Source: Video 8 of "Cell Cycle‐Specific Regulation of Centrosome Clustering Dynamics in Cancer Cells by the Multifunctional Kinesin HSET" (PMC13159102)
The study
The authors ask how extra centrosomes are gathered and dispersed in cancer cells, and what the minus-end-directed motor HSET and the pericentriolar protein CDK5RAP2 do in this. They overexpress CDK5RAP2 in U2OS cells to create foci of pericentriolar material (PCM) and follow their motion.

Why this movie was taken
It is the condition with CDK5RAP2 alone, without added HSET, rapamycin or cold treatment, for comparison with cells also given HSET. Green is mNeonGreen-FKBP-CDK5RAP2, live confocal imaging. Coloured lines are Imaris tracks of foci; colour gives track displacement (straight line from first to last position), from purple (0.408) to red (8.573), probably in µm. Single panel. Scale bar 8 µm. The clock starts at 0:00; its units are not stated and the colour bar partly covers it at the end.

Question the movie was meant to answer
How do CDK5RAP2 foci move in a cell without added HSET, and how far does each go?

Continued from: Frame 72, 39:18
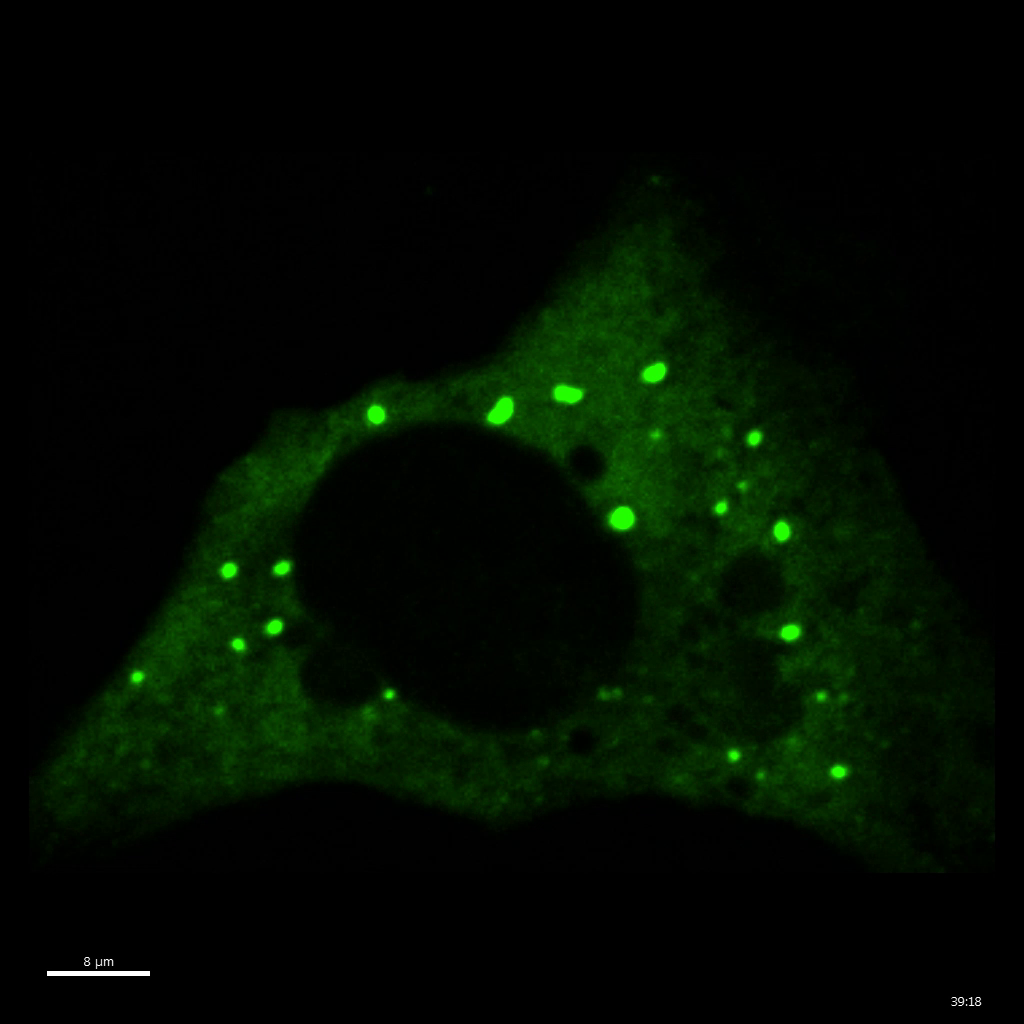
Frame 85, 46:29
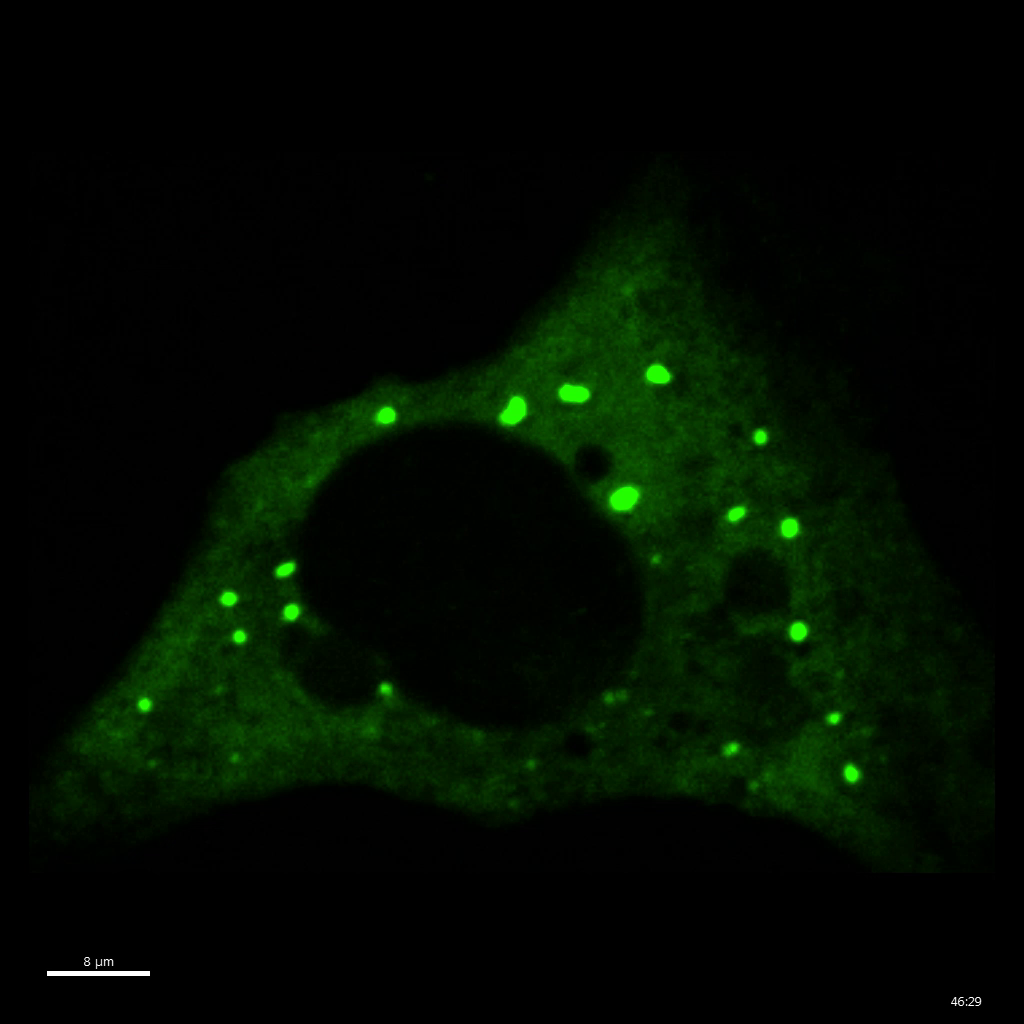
CDK5RAP2 foci keep meeting and parting without merging. Beyond the nucleus, the small focus reverses its earlier separation: it closes from 5 to 1.7 µm of its brighter neighbour by 41:31, backs off, approaches again to about 2.3 µm at 44:17, then retreats to over 4 µm. The fainter focus beside it disappears as the small one becomes elongated, so they may have joined, although the faint one could have moved or left the focal plane.

In the row near the protrusion, the rod again leans toward the oval, narrows the gap to about 4 µm at 43:10, then swings back. Repeated approach and recoil suggests elastic tethering or opposing microtubule forces, but random motion remains possible.

The largest focus moves about 1.6 µm along the nuclear edge by 40:24, then stays there. Across the nucleus, neighbours exchange closest partners: one gap shrinks from 6 to 3 µm while another widens. Endogenous motors, if responsible, still produce no cell-wide gathering.

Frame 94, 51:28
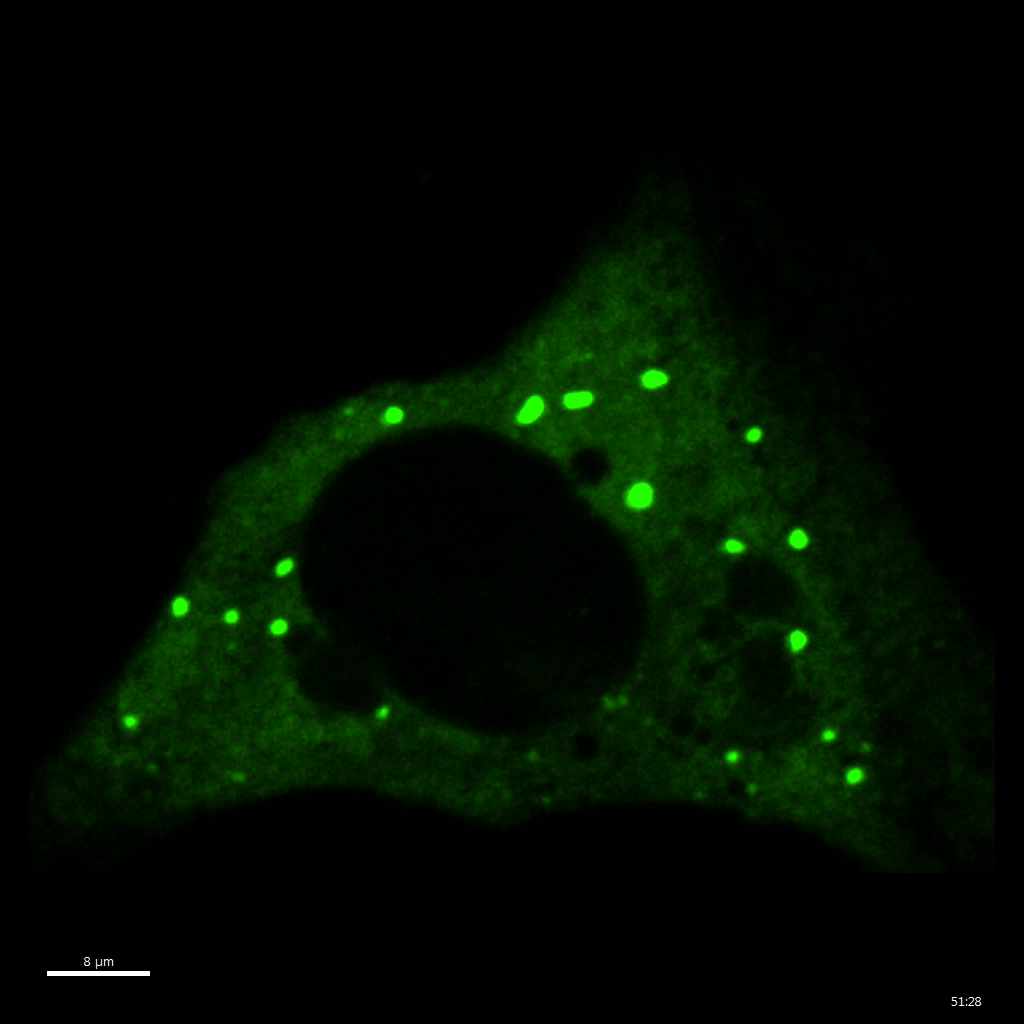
CDK5RAP2 foci can apparently touch and then be pulled cleanly apart, so contact alone does not bind them. Across the nucleus from the largest focus, two foci about 3 µm apart close to 1.3 µm by 48:09 and look joined end to end through 50:55. By 51:28 they lie about 4 µm apart: the brighter one has run roughly 3.5 µm out to the cell margin, while its partner moved only about 1 µm. The lopsided, sudden separation suggests outward transport by a plus-end-directed motor or a microtubule push, acting against only weak adhesion.

A faint focus comes from over 5 µm to within about 2.8 µm of the largest one by 48:09 and 2.6 µm by 49:15, and is gone by 50:22. It may have been absorbed, but no growth of the large focus shows this, and it could have left the focal plane.

In the row near the protrusion, rod and oval close to about 3.5 µm by 47:36 and stay under 4 µm apart without merging, a longer approach than before. The opposite movements still leave no common gathering point.

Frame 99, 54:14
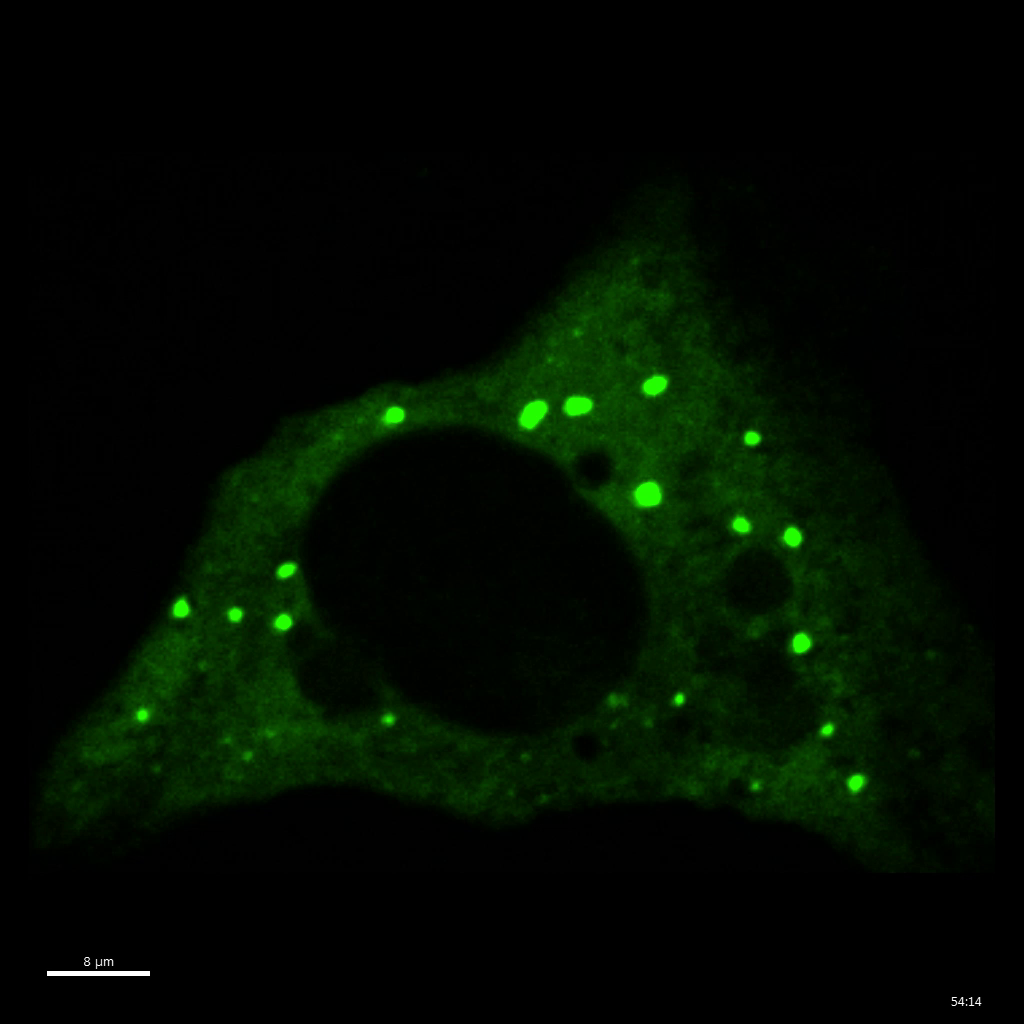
One small CDK5RAP2 focus apparently makes a rapid inward run, while most other foci shift only locally. In the peripheral cytoplasm beyond the large vacuole-like space, this focus stays nearly still until about 53:41, then is lost from its place, and one nearly as bright but a little smaller lies about 6 µm away, much nearer the nucleus, at 54:14. The match in brightness favours a single focus carried toward microtubule minus ends, which endogenous dynein or HSET could do, but one focus could also have left the focal plane as another entered. New images come only about once a minute, so the path and speed are unseen.

Beside the same space, a focus moves about 1.8 µm between 52:35 and 53:08, narrowing the gap to its neighbour from about 5 to 4 µm. Farther out, another pair separates by about 1 µm. Rod and oval remain 3.4–3.7 µm apart, and the focus that ran to the cell margin stays there, so its outward move has not recoiled. An inward run here still does not become shared convergence.

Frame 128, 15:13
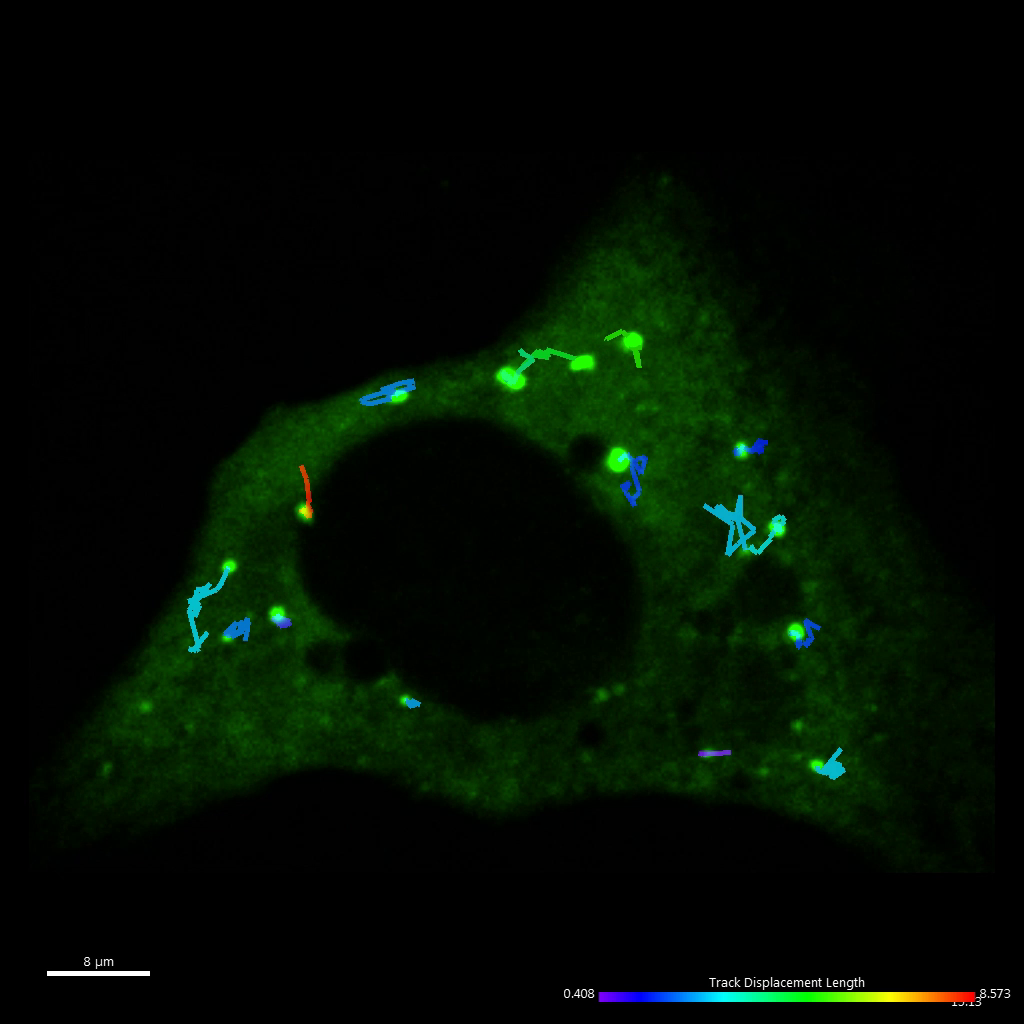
The same U2OS cell is shown again over an earlier period, now with the foci tracked, so these positions are not a late rearrangement. The clock has restarted, and the two foci in the row near the protrusion meet again, separate at 12:27 and one two-lobed body at 15:13, as in the first pass.

The tracks show mostly local wandering of CDK5RAP2 foci, with a few longer moves. Most are scored at roughly 1–3 µm net, those in the row near the protrusion at about 4–5 µm. One track must be read with care: it begins on the small focus beside the nucleus and passes onto the largest focus when the two meet near 8:00, so its early part is not the largest focus's own path. The focus at the far margin moves about 4 µm inward by 15:13, yet its score is only about 3 µm, so this advance is probably partly undone later. One focus follows a nearly straight path along the nuclear margin and is scored near 8 µm. Only about 4 µm is drawn so far, so it apparently keeps going the same way, which fits microtubule-based transport, perhaps by dynein or endogenous HSET. The paths point to no common gathering site.

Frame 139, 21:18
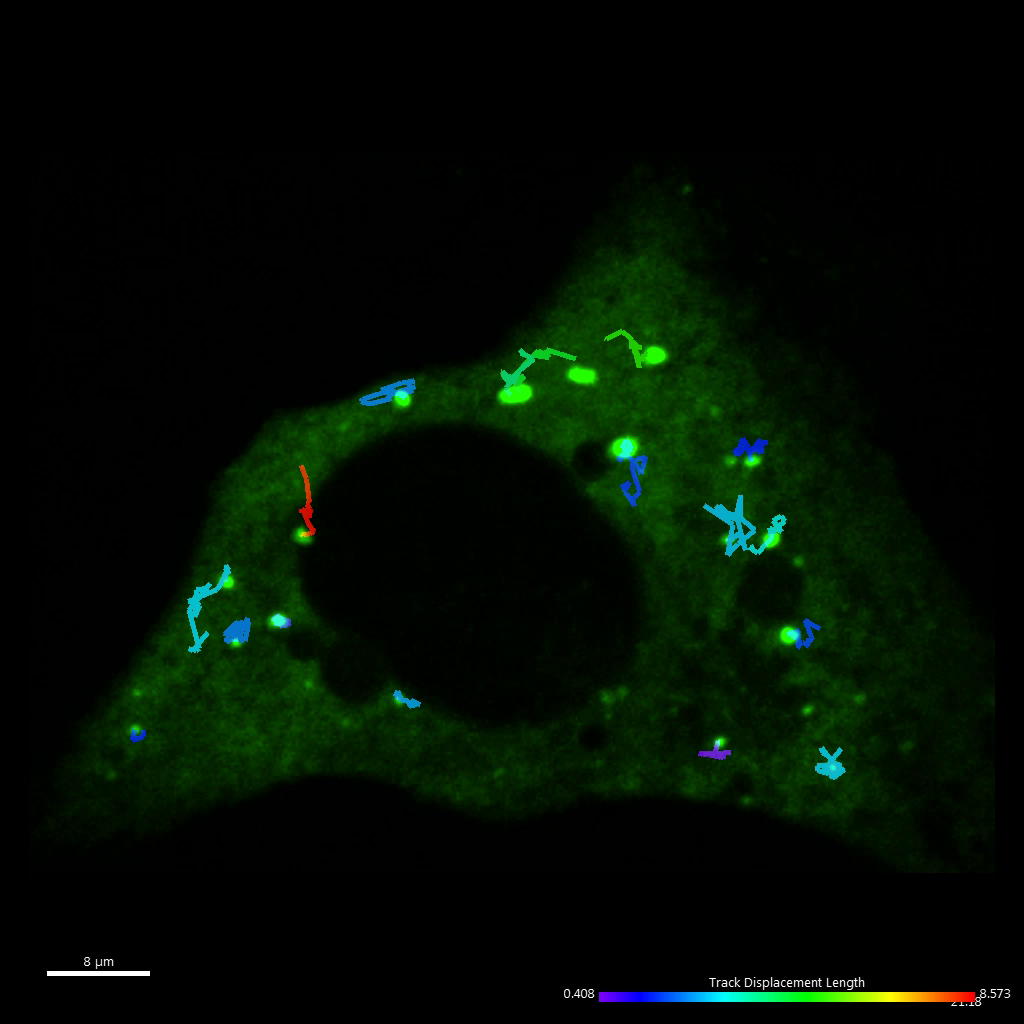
The CDK5RAP2 foci mostly stay confined, and the one strongly directed mover slows. The focus on the nuclear margin travels about another 1.5–2 µm the same way, mostly by 17:26. It then overlaps the nuclear edge as an oblique, elongated body and steps slightly outward by 20:12. It is now about 5.4 µm from its start, so the continued advance I inferred is happening, but in steps, as if a motor or microtubule engages intermittently. The far-margin focus backs off by just over 1 µm, as its low score suggested.

In the row near the protrusion, the rod flattens from oblique to nearly parallel with the nuclear edge and drifts about 1.3 µm, while the outermost focus moves away from the oval, widening their gap from about 4.3 to 5.9 µm.

Across the nucleus from this row, a vacuole-like space enlarges abruptly between 17:59 and 19:06, perhaps by fusion or by moving into the focal plane. Nearby foci barely respond, so its swelling does not drive their motion.

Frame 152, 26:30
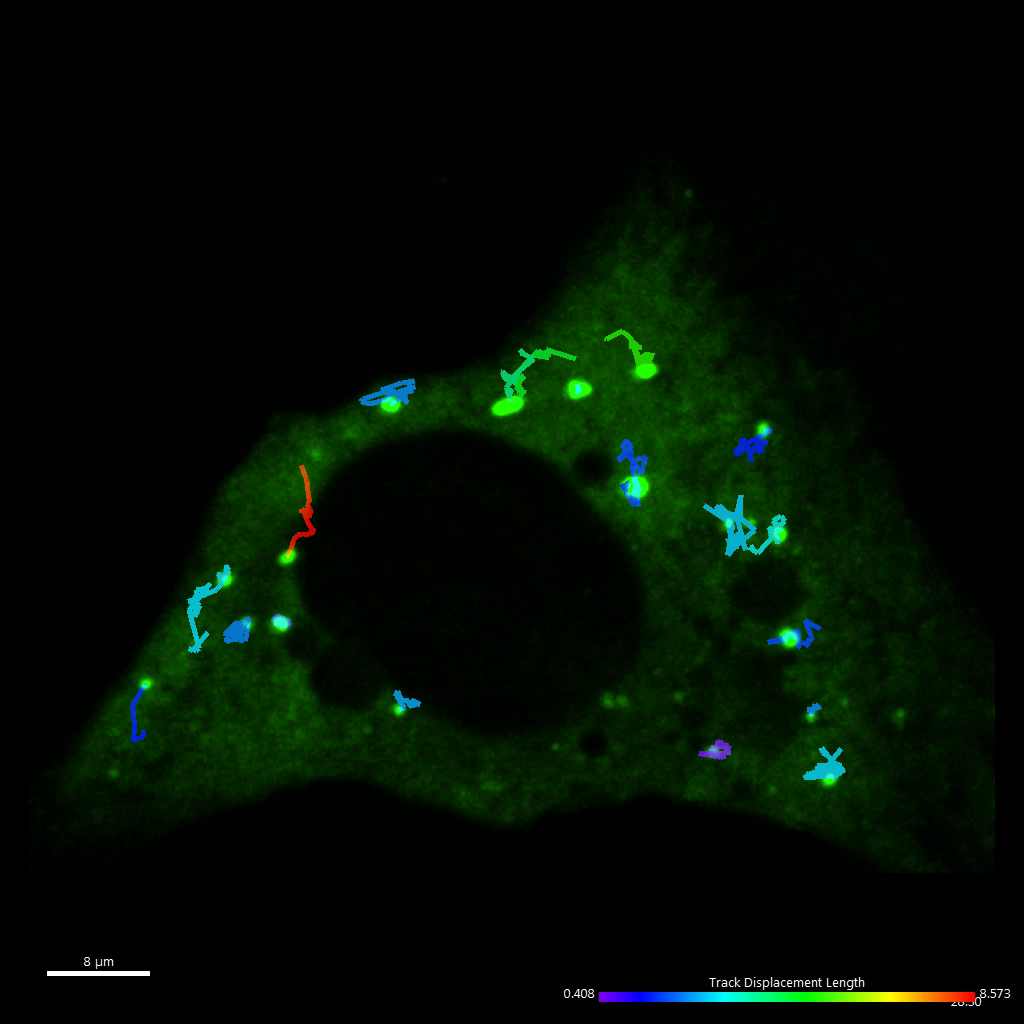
The largest CDK5RAP2 focus makes one directed advance and then stalls. Between about 23:31 and 24:38 it runs roughly 4 µm along the nuclear flank, then wavers by 1–1.5 µm. Its drawn path seems to go back over covered ground, but that ground was covered by the small focus it absorbed near 8:00, on which the track began; the largest focus had not been there before. The run is therefore a real gain in position that a displacement score measured from the small focus's start understates. A motor or pushing microtubule along the nuclear flank fits, though confinement beside the nucleus could also guide it.

The strongly directed focus takes another step of about 2 µm, now angling away from the nuclear edge, then stalls about 7 µm from its start. Leaving the nucleus argues against purely minus-end-directed transport toward a perinuclear centre.

Near the far margin, a small focus advances almost 4 µm inward in two steps with a pause between. Its low score, probably under 2 µm, implies a later return.

The row near the protrusion shifts about 1 µm toward the nucleus. The nucleus and nearby vacuole move slightly the same way, so part of this shift is probably passive.

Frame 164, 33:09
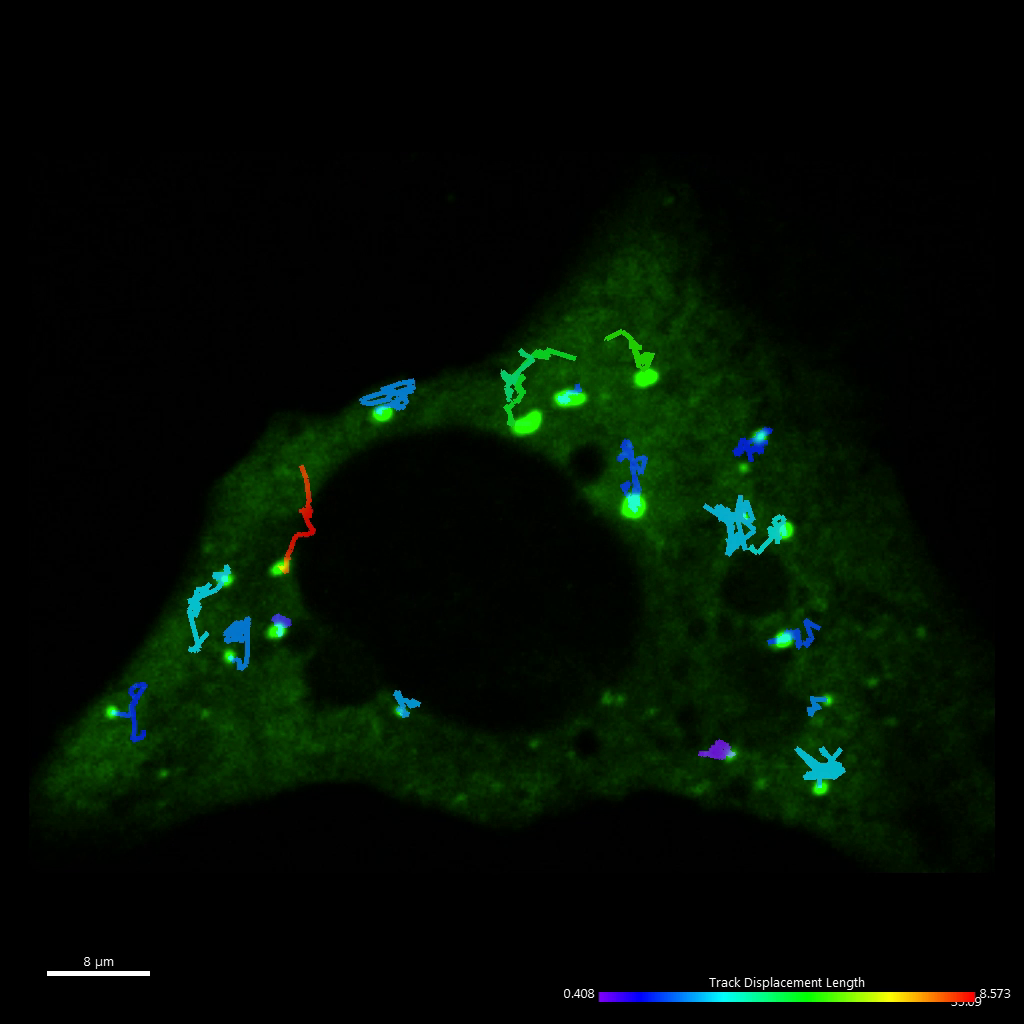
The CDK5RAP2 foci mix reversible excursions with a few lasting steps. Far from the nucleus, one focus runs about 3 µm inward by roughly 30:43 and is mostly back by 31:49. Its track keeps this as a spike, so the return I described on the first pass is scored as the same focus. The small far-margin focus also reverses its inward advance, ending about 3 µm back toward the margin as its low score suggested. Such reversals fit opposing motors or microtubule pushes, though elastic recoil could contribute.

The strongly directed focus advances only about 1 µm more, becoming elongated about 8 µm from its start, so it has nearly reached its scored displacement.

Near the protrusion, the rod swings upright between 30:43 and 31:49, then moves obliquely against the nuclear edge by the end, at 35:09. The largest focus settles about 1.5 µm farther down the nuclear flank, so its advance has not been reversed.

